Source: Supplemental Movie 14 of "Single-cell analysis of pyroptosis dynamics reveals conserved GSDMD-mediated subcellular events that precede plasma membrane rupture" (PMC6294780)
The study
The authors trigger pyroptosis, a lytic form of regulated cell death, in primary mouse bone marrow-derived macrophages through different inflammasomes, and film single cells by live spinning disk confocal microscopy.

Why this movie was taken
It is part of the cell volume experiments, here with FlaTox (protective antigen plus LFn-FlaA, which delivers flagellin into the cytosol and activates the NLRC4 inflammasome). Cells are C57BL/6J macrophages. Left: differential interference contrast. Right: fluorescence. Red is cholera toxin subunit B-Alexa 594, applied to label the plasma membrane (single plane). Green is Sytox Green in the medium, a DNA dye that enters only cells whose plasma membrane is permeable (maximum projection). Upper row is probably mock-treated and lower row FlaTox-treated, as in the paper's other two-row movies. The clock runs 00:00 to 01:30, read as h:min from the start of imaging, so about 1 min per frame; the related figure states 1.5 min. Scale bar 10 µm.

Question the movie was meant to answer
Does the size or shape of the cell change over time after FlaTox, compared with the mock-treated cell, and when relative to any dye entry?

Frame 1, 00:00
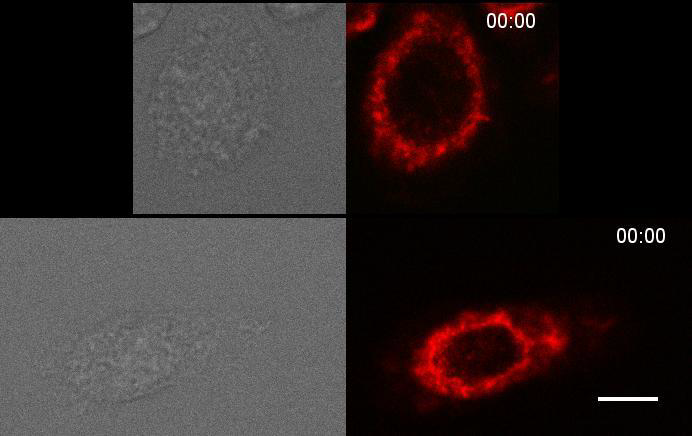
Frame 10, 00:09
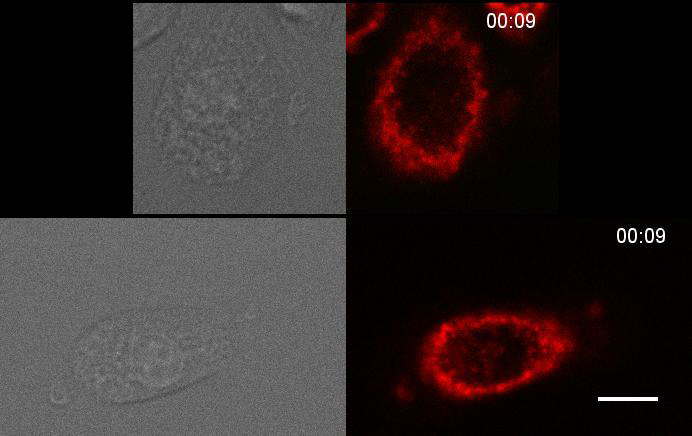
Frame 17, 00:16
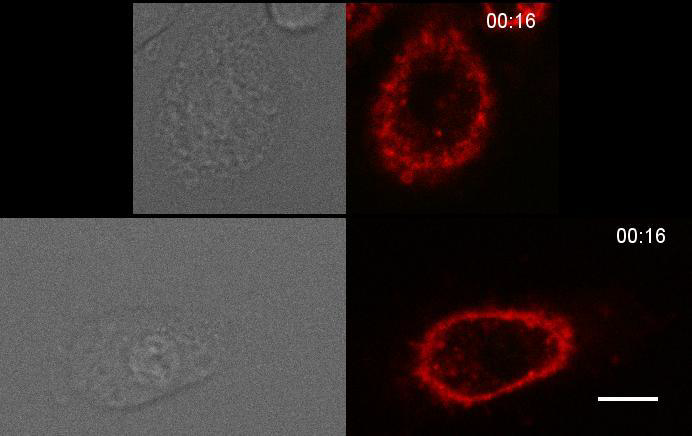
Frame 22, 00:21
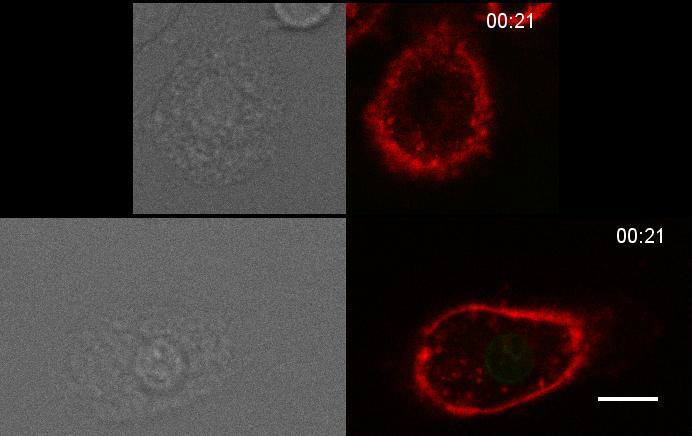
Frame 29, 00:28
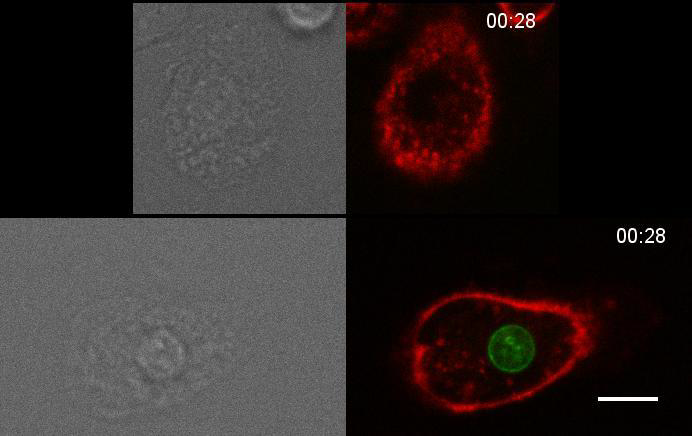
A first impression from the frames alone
The footprint starts to enlarge before Sytox is measurable, then grows fastest as dye enters. Seen: the cell steps up in area around 00:10 and grows to about 27 by 16 µm by 00:16, while only a trace of nuclear Sytox emerges at 00:13-00:15. It then reaches about 29 by 19 µm by 00:21 as dye becomes clear. The mock outline shows no matching upward trend over this time. Inference: ion and water flux through few or small lesions may precede detectable dye, giving a slow phase and then a fast phase. One optical plane cannot exclude flattening or a focus change.

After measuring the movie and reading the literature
Dying macrophage swells fastest as dye enters
In this one FlaTox-treated macrophage the visible outline widens a little in the minutes before a DNA dye becomes measurable and then much faster as the dye enters; the source paper already reports swelling before dye entry, and a second cell does not support the idea that most of the swelling comes after the dye.

First, what could not be tested: volume, ion entry and gasdermin dependence were not measured in this movie, which shows one FlaTox cell in one optical plane. The cause is inference.

The cell does swell in outline. Its area is about 299 µm² over frames 2-10, 330 at 00:10, 360 at 00:16, 464 at 00:21 and about 499 at plateau. Growth is slow in frames 11-16 (3.8 µm² per frame), fast in 17-22 (21.9) and over by frame 29; mock shows no matching rise. Nuclear Sytox leaves baseline at 00:14-00:16. About 30% of the gain is made by 00:16 and about 70% afterwards.

The fast phase is solid. The "start at 00:10" is not. It is a single-frame step coinciding with a sudden fall of red over the cell centre that mock does not share. The slope is no different before and after, the upper DIC edge stays still, and red width is flat until frame 17. At a lower threshold there is no net gain from frame 1 to 16. A modest pre-dye gain is likely but may be partly a change of section or surface.

Two LeTx cells were compared. In Movie 13 area creeps up for about 20 min, nearly levels, then jumps from about 309 to 394 µm² in 1.5 min; Sytox is 2 SD up at 81.5 min and 5 SD at 82.0. Here most of the gain precedes clear dye, which counts against extending the 70% figure. Movie 2 has no slow phase and a step with dye entry, on a rough measurement. So a fast step near dye onset is seen in 3 of 3 cells, a slow pre-dye phase in 2 of 3. In FlaTox Movie 16, one cell, calcium signal leads PI by two frames, compatible with early ion flux.

The paper already reports FlaTox swelling before Sytox, plots z-stack volumes of 16 cells with a slow then faster rise (Fig. 6d, Supp. Fig. 7b), shows apparently this cell (Fig. 6c) and proposes small pores that grow. The first reader's idea is essentially the authors' model. Its Sytox curve jumps from zero to about 28% at time zero, suggesting a detection threshold, so swelling may overlap weak dye more than the graph shows; that is a lead from one cell. The nearest other paper opened, PMC5682879, saw swelling follow Sytox Blue entry.

Verdict: widening and fast phase confirmed, the 00:10 onset doubtful, the phenomenon already in the source paper.

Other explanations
1. The early area step is a focus or section shift, or loss of ruffles giving a smoother dome. For: simultaneous drop of centre red, unchanged mock, flat red width, still upper DIC edge, no net early gain at threshold 25 from frame 1. Against: the lower DIC edge moves with the red edge and threshold-40 area keeps creeping up. About 50% that much of the 00:10 step has this cause; about 10% for the fast phase.
2. Flattening or spreading at constant volume. For: one plane only; no height data for this cell. Against: the paper's mean z-stack volumes rise before Sytox (Fig. 6d). About 10% for the whole rise.
3. One accelerating process seen through two detection limits, not two phases. For: 1-min sampling in Movie 14; Movie 2 lacks a slow phase. Against: Movie 13 nearly levels (74-79.5 min) before its jump. About 40%.
4. Drift, bleaching or threshold making the fast phase. Against: thresholds 25 and 40 and the ridge contour all rise, threshold 60 does too until frame 22; bleaching would shrink an outline. Under 3%.

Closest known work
PMC6294780 (source, opened): same cell, phenomenon and proposed mechanism; it places nearly all mean swelling before Sytox.
PMC5682879 (opened), nearest other paper: macrophages with RodTox; swelling begins after Sytox Blue influx, and ruffling stops at influx. Same: swelling tied to dye entry. Differs: no slow phase before dye in the passages read; swelling scored by eye as membrane extrusions; smaller dye at 1 µM.
PMC10611922 (opened): swelling, and cytosolic dye loss just before PI; no volume time course in the passages read.
PMC8748731 (opened for search terms only): abstract reports gasdermin pores opening and closing; no swelling passage found.
PMC8293990 (not opened, abstract only): osmotic swelling in pyroptotic astrocytes.
Left as new: only the timing of the fast step against unthresholded dye in this one FlaTox cell.

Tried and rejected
Ridge-maximum contour: rises like the mask but is irregular in frame 1 and fails after about frame 50 where the membrane folds inward. Threshold 60 loses the closed ring from frame 23. Threshold 25 includes a dim halo and shows no net gain from frame 1 to 16. DIC edge detector is unreliable after frame 17. Closed-mask area in Movie 13 fails at the step because label dims on the left; convex hull used instead, which has one outlier spike near 27 min. Movie 2: at threshold 35, 249-294 µm² over frames 91-129, then 371 at frame 131 as Sytox rises from 7.2 to 9.9; threshold 20 is unstable before onset and blebs or neighbours contaminate later values. Mock in Movie 14 falls from about 400 to 291 by the end, in a cell whose outline dims and moves towards the panel edge, so it is a control only for the early frames. Two scripts crashed; the Movie 13 and Movie 2 measurements were redone.

